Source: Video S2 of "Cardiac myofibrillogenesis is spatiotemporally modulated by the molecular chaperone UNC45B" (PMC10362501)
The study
The authors turn human H9 embryonic stem cells into cardiomyocytes in culture and study how sarcomeres, the contractile units of muscle, are assembled. They delete UNC45B with CRISPR-Cas9 in a line carrying the MYH6:mCherry cardiac reporter, and also put UNC45B back or overexpress it.

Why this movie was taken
It is part of the test of adding UNC45B back. The label in the frames reads UNC45B-/-:OE-CMs: cardiomyocytes from the UNC45B knockout line made to express UNC45B ectopically. There is one panel, a fluorescence view of a cell culture; no wild-type or plain knockout cells are shown alongside. Red is most likely the MYH6:mCherry reporter, which marks cells expressing the cardiac myosin gene MYH6; the legend does not name the channel. Dark areas have little or no red signal; what they are is not stated. Differentiation day, frame interval, playback speed and scale are not given, and no clock or scale bar is visible in the frames seen.

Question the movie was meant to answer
Do these cells show any contractile movement and, if so, where in the field, how regularly and how often?

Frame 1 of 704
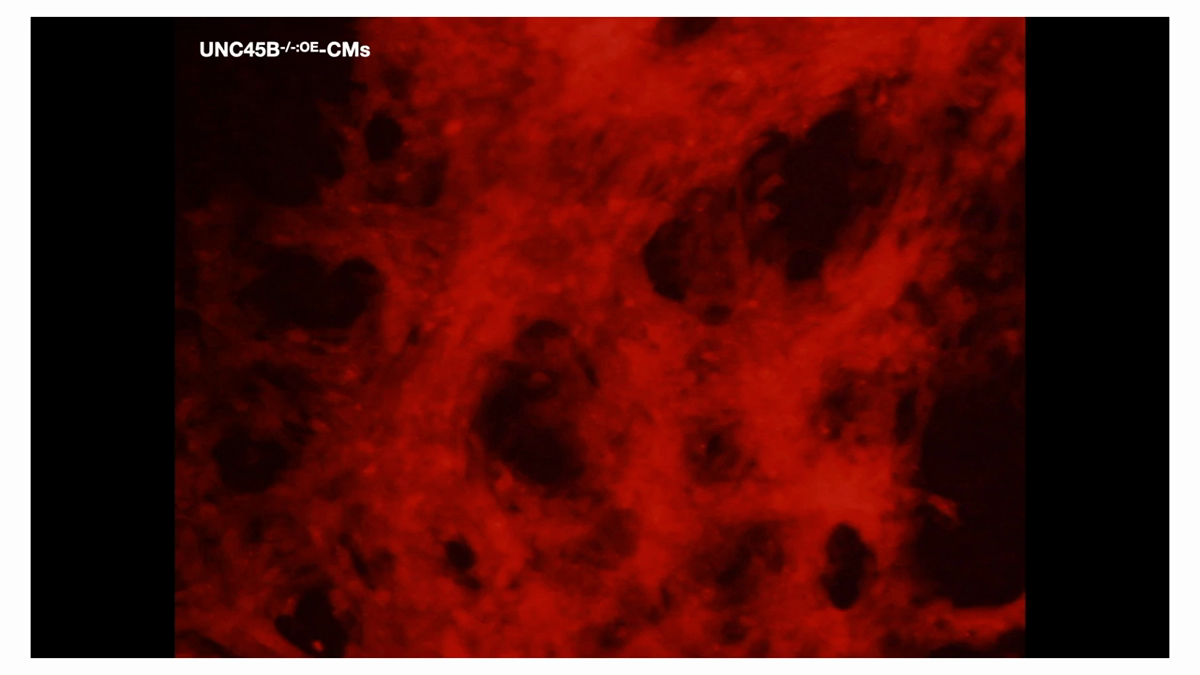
These cells have taken on a cardiac identity and form a connected sheet: the mCherry signal, most likely the MYH6 reporter, fills thick, interlaced strands that run around gaps with little signal. Those gaps may be bare dish or cells without MYH6 activity. The reporter tells us that the MYH6 gene is switched on, not that myosin is folded or built into sarcomeres, and no striations can be resolved here.

In a working cardiomyocyte, an action potential raises calcium, calcium acts through troponin to free binding sites on actin, and myosin heads pull the thin filaments so that each sarcomere shortens. Gap junctions pass the excitation to neighbours, so a connected sheet can beat together. From other work, UNC45B acts with Hsp90 to fold the myosin motor domain; without it, myosin tends to misfold and thick filaments assemble poorly, so a cell could be excited yet generate little force.

Here the knockout cells have been given UNC45B again, and the test is whether force returns. Rhythmic tugging of strands and gap edges would show it. A single frame cannot say whether the sheet is contracted, relaxed or inactive, so this serves as the positional reference. The continuous strands provide a plausible path for spreading beats.

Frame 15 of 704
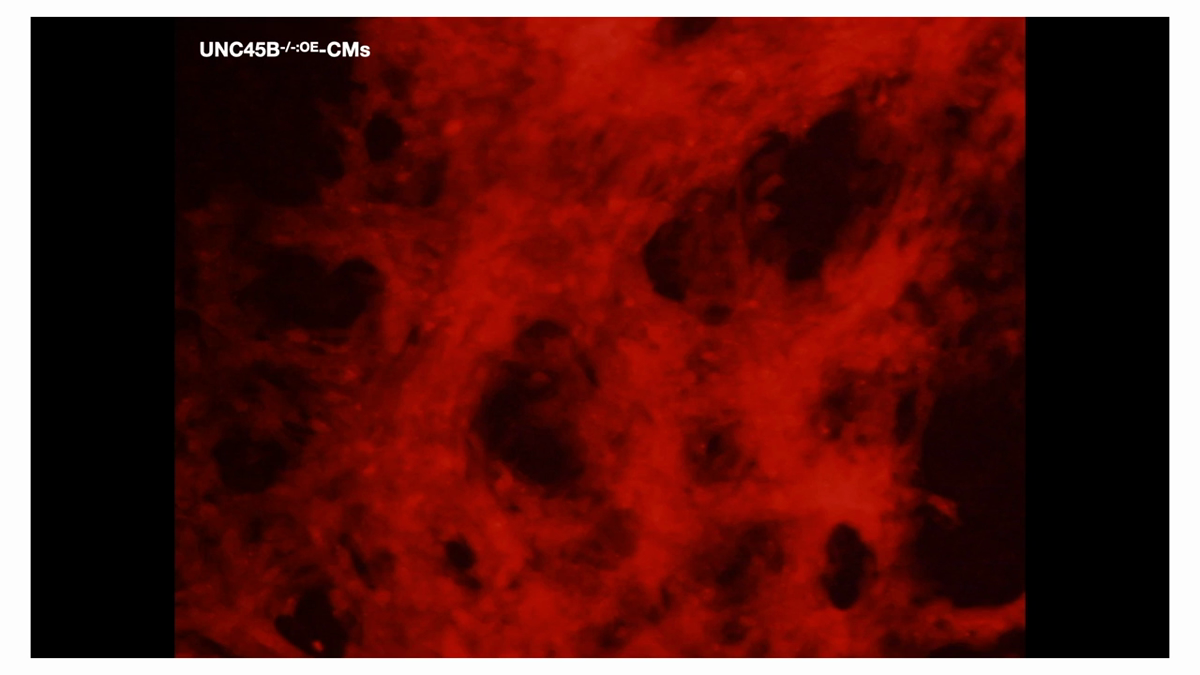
The cardiomyocyte sheet shows no contraction over this stretch, but the stillness probably says nothing about the cells. The strands, the rims of the gaps and the bright spots keep their positions, and even the fine grain in the empty gaps is unchanged from frame to frame. A live camera view would show fresh noise there, so this looks like one picture held on screen.

I therefore cannot read it as rest between beats, when calcium is low and troponin-tropomyosin keeps most myosin heads off actin. Nor can I read it as sustained contraction, missing excitation or too little force. The held picture could have been taken at any phase of a beat, and it counts neither for nor against rescue by UNC45B.

What it does preserve is the layout of the tissue: a broad upper strand, a thick central strand beside the large central gap, and a dimmer, looser side. Movement of these parts toward and away from one another would be the first usable evidence of contraction.

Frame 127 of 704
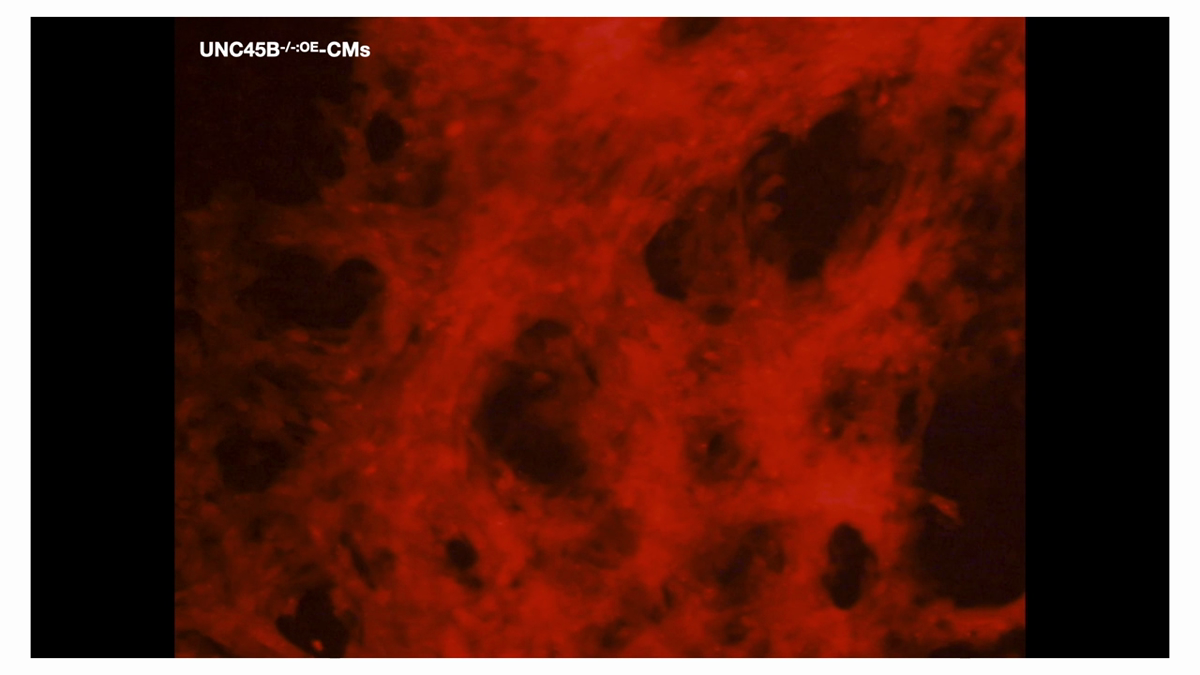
The cardiomyocytes are contracting rhythmically: the live view begins just before frame 30, and eight strokes follow by frame 127, about 13 frames apart. Frame 127 catches the tissue just after one of these quick strokes.

The largest movement is in the broad, mCherry-bright upper strand, which shifts by about 1% of the field width. The dimmer, looser side moves the same way, toward the thick central strand, but only about a third as far. Tissue at the opposite margin, beside the large gap there, moves the other way, also inward. Both sides converging on the interior rules out stage movement and suggests that the inward stroke is the contraction: calcium has probably risen in coupled cells and their myosin is shortening sarcomeres, while less active neighbours are dragged or stretched.

Active myosin fits restored UNC45B folding, but this movie contains no knockout to compare. The strands and gaps keep their arrangement, so beating has not torn the sheet. The tint shift when the live view starts also affects the gaps, so it does not indicate changed MYH6 activity.

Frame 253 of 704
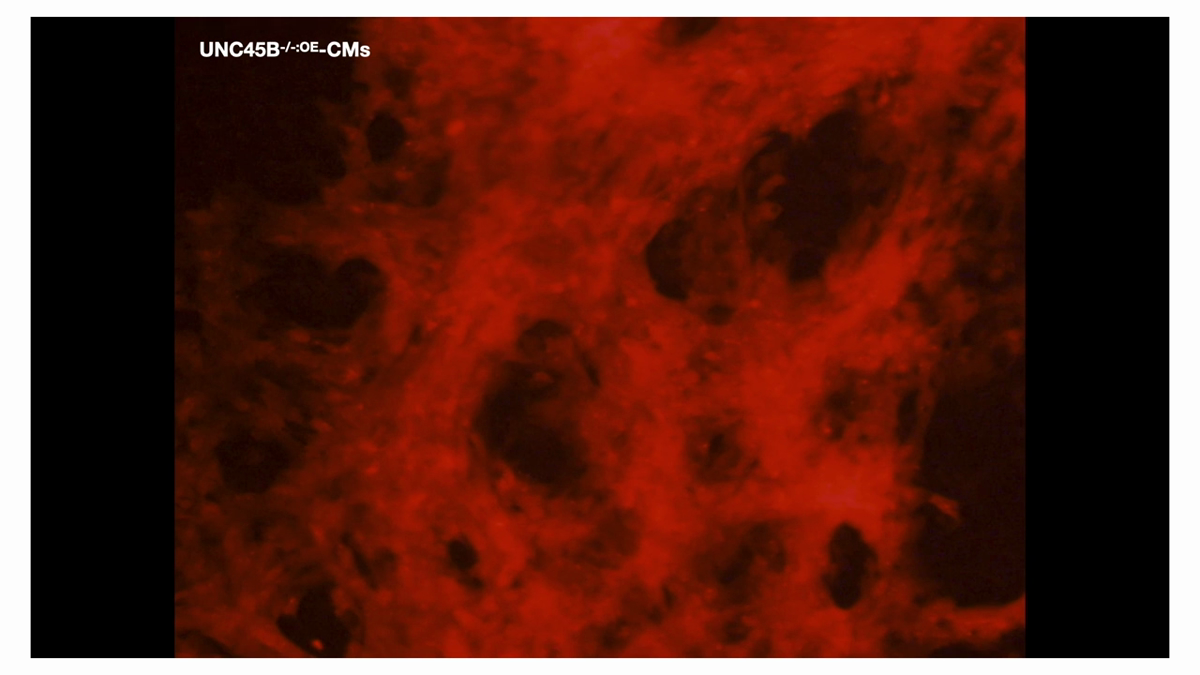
The cardiomyocytes beat repeatedly and evenly, with contraction alternating with relaxation. Ten inward strokes fall between frames 127 and 253, about 12.5 frames apart, with no pause or dropped beat; frame 253 itself is near the inward end of one.

The broad upper strand again travels furthest. Tissue beside the small gaps on the dimmer side is drawn toward the thick strand, eases back and is drawn in again with the same rhythm, and the rim of the gap across the strand moves less.

The inward position is brief, while the outward position is kept for roughly half of each cycle. That is what short contractions separated by rest would give. Each release probably means calcium is being pumped back into stores or out of the cells, letting cross-bridges detach while titin and stretched neighbours recoil. From other work, stem-cell-derived cardiomyocytes beat on their own (PMC4735644), and self-pacing would explain this regular repetition.

The same strands and gaps persist, so many small beats have caused no visible tearing. Beats per minute cannot be given without the frame interval.

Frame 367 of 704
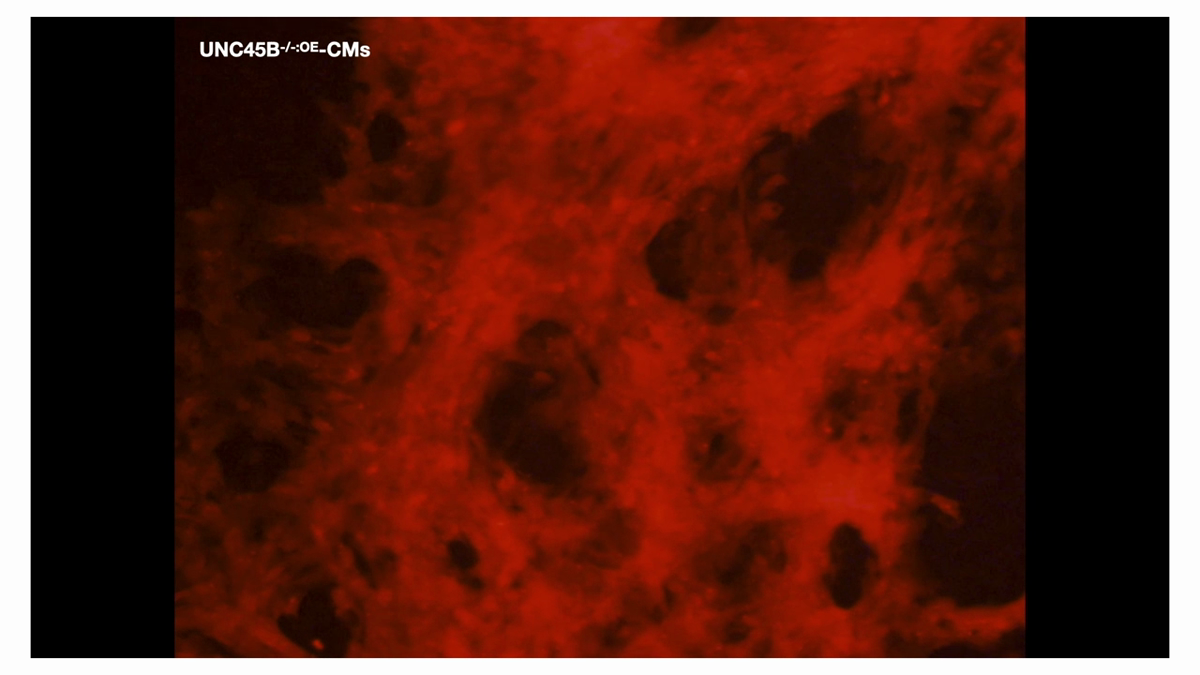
The cardiomyocytes keep beating with much the same movement: nine more strokes by frame 367, about 12.7 frames apart. The pace is as steady as the frame spacing can resolve.

The two directions differ in speed. The upper strand and the dimmer side move inward within about two frames, as just before frame 367, and slip back outward over about four to six. Faster inward than outward movement fits calcium-triggered shortening followed by slower relaxation, and strengthens the view that the inward stroke is the active one. In the upper strand the return slightly overshoots and then creeps inward before the next stroke, probably elastic recoil settling.

The gap rim across the strand moves less in the same direction, so it is probably carried by stronger pulling in the upper part of the sheet.

Strands and gaps keep their arrangement, so many beats have caused no visible damage. Contractility has persisted, which fits working myosin after UNC45B was returned, although force and the degree of rescue remain unmeasured.

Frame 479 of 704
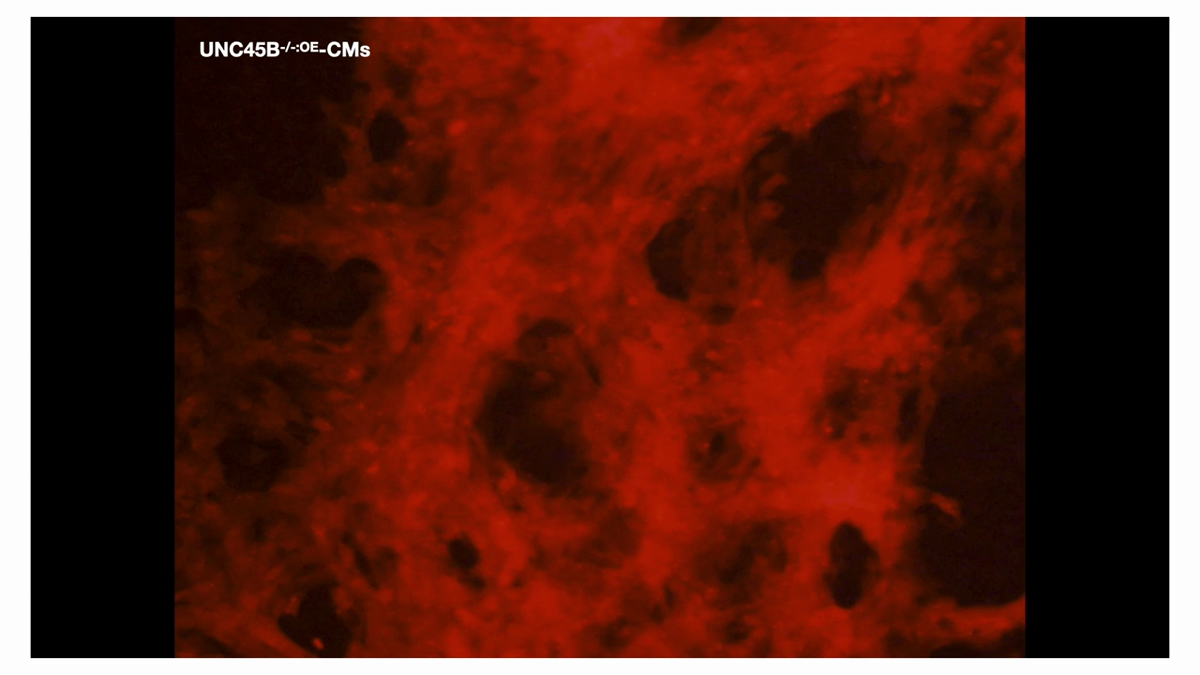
The cardiomyocytes keep beating without visible fatigue. Nine more strokes occur by frame 479, about 12.6 frames apart, and the upper strand still travels as far as it did earlier. The steady interval suggests self-pacing cells exciting their coupled neighbours, with no skipped beat.

In the cycle before frame 479, tissue beside the small gaps on the dimmer side moves outward over about four frames, stays there, and returns inward over about three or four. The speeds are less different in this single cycle, but the repeated pattern still has a quicker inward stroke and a longer stay outward. I therefore read the outward stay as relaxed tissue between contractions, rather than cells on the dimmer side pulling outward. Without a calcium signal this remains an inference.

The rim across the strand moves less, so force is still unevenly generated or transmitted. The parts of the sheet return to nearly the same relative places, as expected of elastic recoil. Sustained beating requires continued calcium cycling, ATP supply and working cross-bridges, consistent with UNC45B-supported myosin, but it does not by itself establish rescue.

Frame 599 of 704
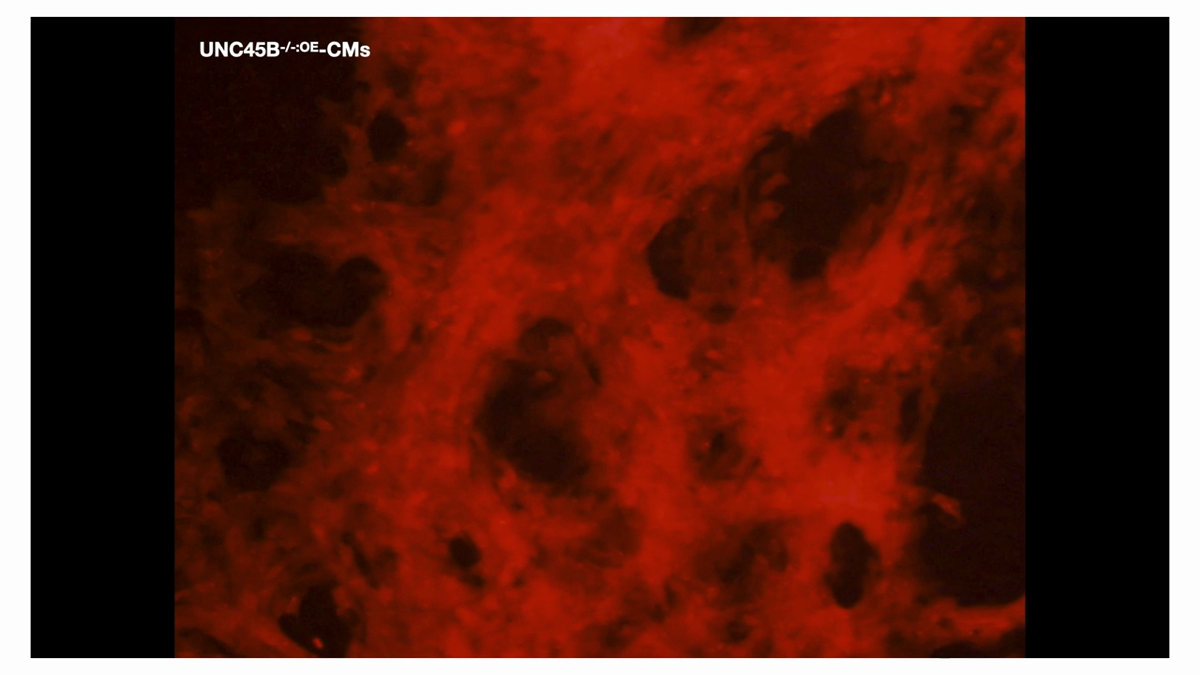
The cardiomyocytes keep their beat, with nine more strokes by frame 599, now about 13.3 frames apart, slightly longer than before. In the cycle leading to frame 599, tissue on the dimmer side moves outward, stays there for several frames and is then drawn quickly inward. The held outward phase therefore recurs, and most likely is rest between contractions.

The pull has a spatial pattern. During the inward stroke, the part of the upper strand beside the upper gaps shortens by roughly 3%, while its end facing the dimmer side lengthens by a similar amount. The shortening part also moves slightly before the rest. It probably holds the strongest contractile cells, and the tissue between it and the dimmer side is stretched. The lower sheet and the opposite margin move less, but with the same rhythm and partly in opposite directions, and a bright spot inside the large central gap barely moves, so this is not stage motion.

The sheet's architecture is preserved. A brief brightening near frame 587 also affects the gaps, so it is not a change in the reporter. Beats per minute remain unknown, and so does how much of this contractility depends on the returned UNC45B.

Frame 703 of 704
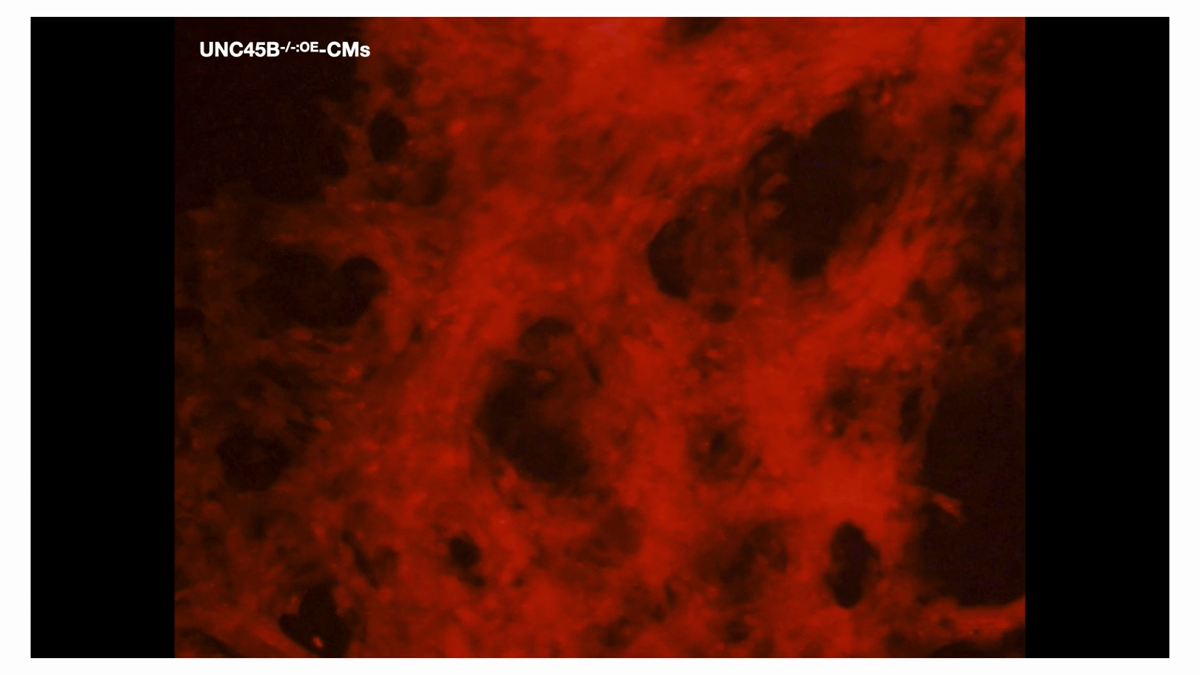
The cardiomyocytes are still beating at the end of the movie, with eight more strokes about 13 frames apart; frame 703 is caught just after the last inward stroke. The upper strand moves most, the dimmer side follows less, and the opposite margin moves inward from its own side. The rim across the strand follows weakly, and the spot inside the central gap stays nearly still, so the uneven pull persists.

The tissue stays outward for several frames and is then drawn in quickly, which probably marks the onset of contraction across coupled cells after a period of rest. The stroke in the upper strand has lost no more than a few percent of its size over the recording.

The movie therefore shows repeated, regular contraction across a connected sheet, strongest in one part, with no visible damage and at most a slight lengthening of the interval. Some cells must have force-generating myosin, as expected if the added UNC45B supports its folding. The small movement could mean weak force or a stiff, anchored sheet. Beat rate needs a time scale, and the extent of rescue needs knockout and wild-type cells measured the same way.

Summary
Cardiomyocytes contract when an action potential raises calcium, troponin exposes actin, and myosin shortens sarcomeres. Gap junctions can spread the excitation, and calcium removal allows relaxation. From other work, UNC45B forms a complex with Hsp90 and promotes folding of the myosin motor that this process needs (PMC2377097).

Here a connected, probably MYH6:mCherry-positive sheet beats with small movements. Up to about frame 28 the movie holds one picture, so that stillness is not evidence of rest. From then to frame 703 the sheet makes 53 strokes, about 12.8 frames apart. The broad upper strand moves most, about 1% of the field width, and both sides of the sheet converge inward with each stroke. The inward movement is quicker and briefer than the return, and the tissue then stays outward until the next stroke, so the inward movement is most likely contraction and the outward position rest. The sheet's architecture persists without tearing, and stroke size falls by only a few percent. Some cells evidently have working myosin, consistent with UNC45B support.

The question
The cells do move contractilely. Movement is largest in the broad upper strand. The dimmer side moves about a third as far, in the same direction; the lower sheet and the opposite margin move a little, partly in the reverse direction. The rim across the strand moves less and the spot inside the central gap barely moves. The rhythm is regular: intervals range from about 11 to 15 frames, a spread mostly explained by coarse frame spacing, with no pause or dropped beat. The mean interval may lengthen slightly, from about 12.5 to about 13.2 frames.

Whether, where and how regularly are answered, although pulling and carried cells are separated only by inference. How often is answered only in frames per beat, because the frame interval is unknown. This movie has no controls. In the study's companion recording, plain knockout cells show no beating when followed in the same way, while wild-type cells beat with larger movement across most of the field. That supports restored contractility with UNC45B, probably incomplete in this field, but single fields of different density cannot measure rescue.

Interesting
1. The upper strand shortens by roughly 3% beside the upper gaps and is stretched by a similar amount toward the dimmer side, and its shortening part moves first by about half a frame. This suggests a strong group of cells pulling on weaker or passive ones. I am confident of the pattern and less sure of its cause, since a sheet's contraction need not start where its excitation does (PMC7511828). Simultaneous calcium imaging and motion tracking, with sarcomeres labelled, would show which cells are active.

2. Motion is uneven although mCherry-positive strands appear continuous. UNC45B or assembled myosin may vary between cells, or coupling, stiffness or anchorage may differ. I am confident of the unevenness, not the cause. Voltage or calcium mapping, followed by UNC45B, α-actinin and connexin-43 staining of the same field, would separate these.

3. The interval between beats may lengthen by several percent during the recording while stroke size barely changes. Slowing of the pacing cells, from cooling or light exposure for example, would do this without loss of force. My confidence is low, because the change is small and the frame timing is unknown. A longer recording with a clock, temperature control and reduced light would test it. The slow shift of gap rims over the movie is not tissue creep: the whole field, including the lower sheet, moves together by about 0.4% of its width.

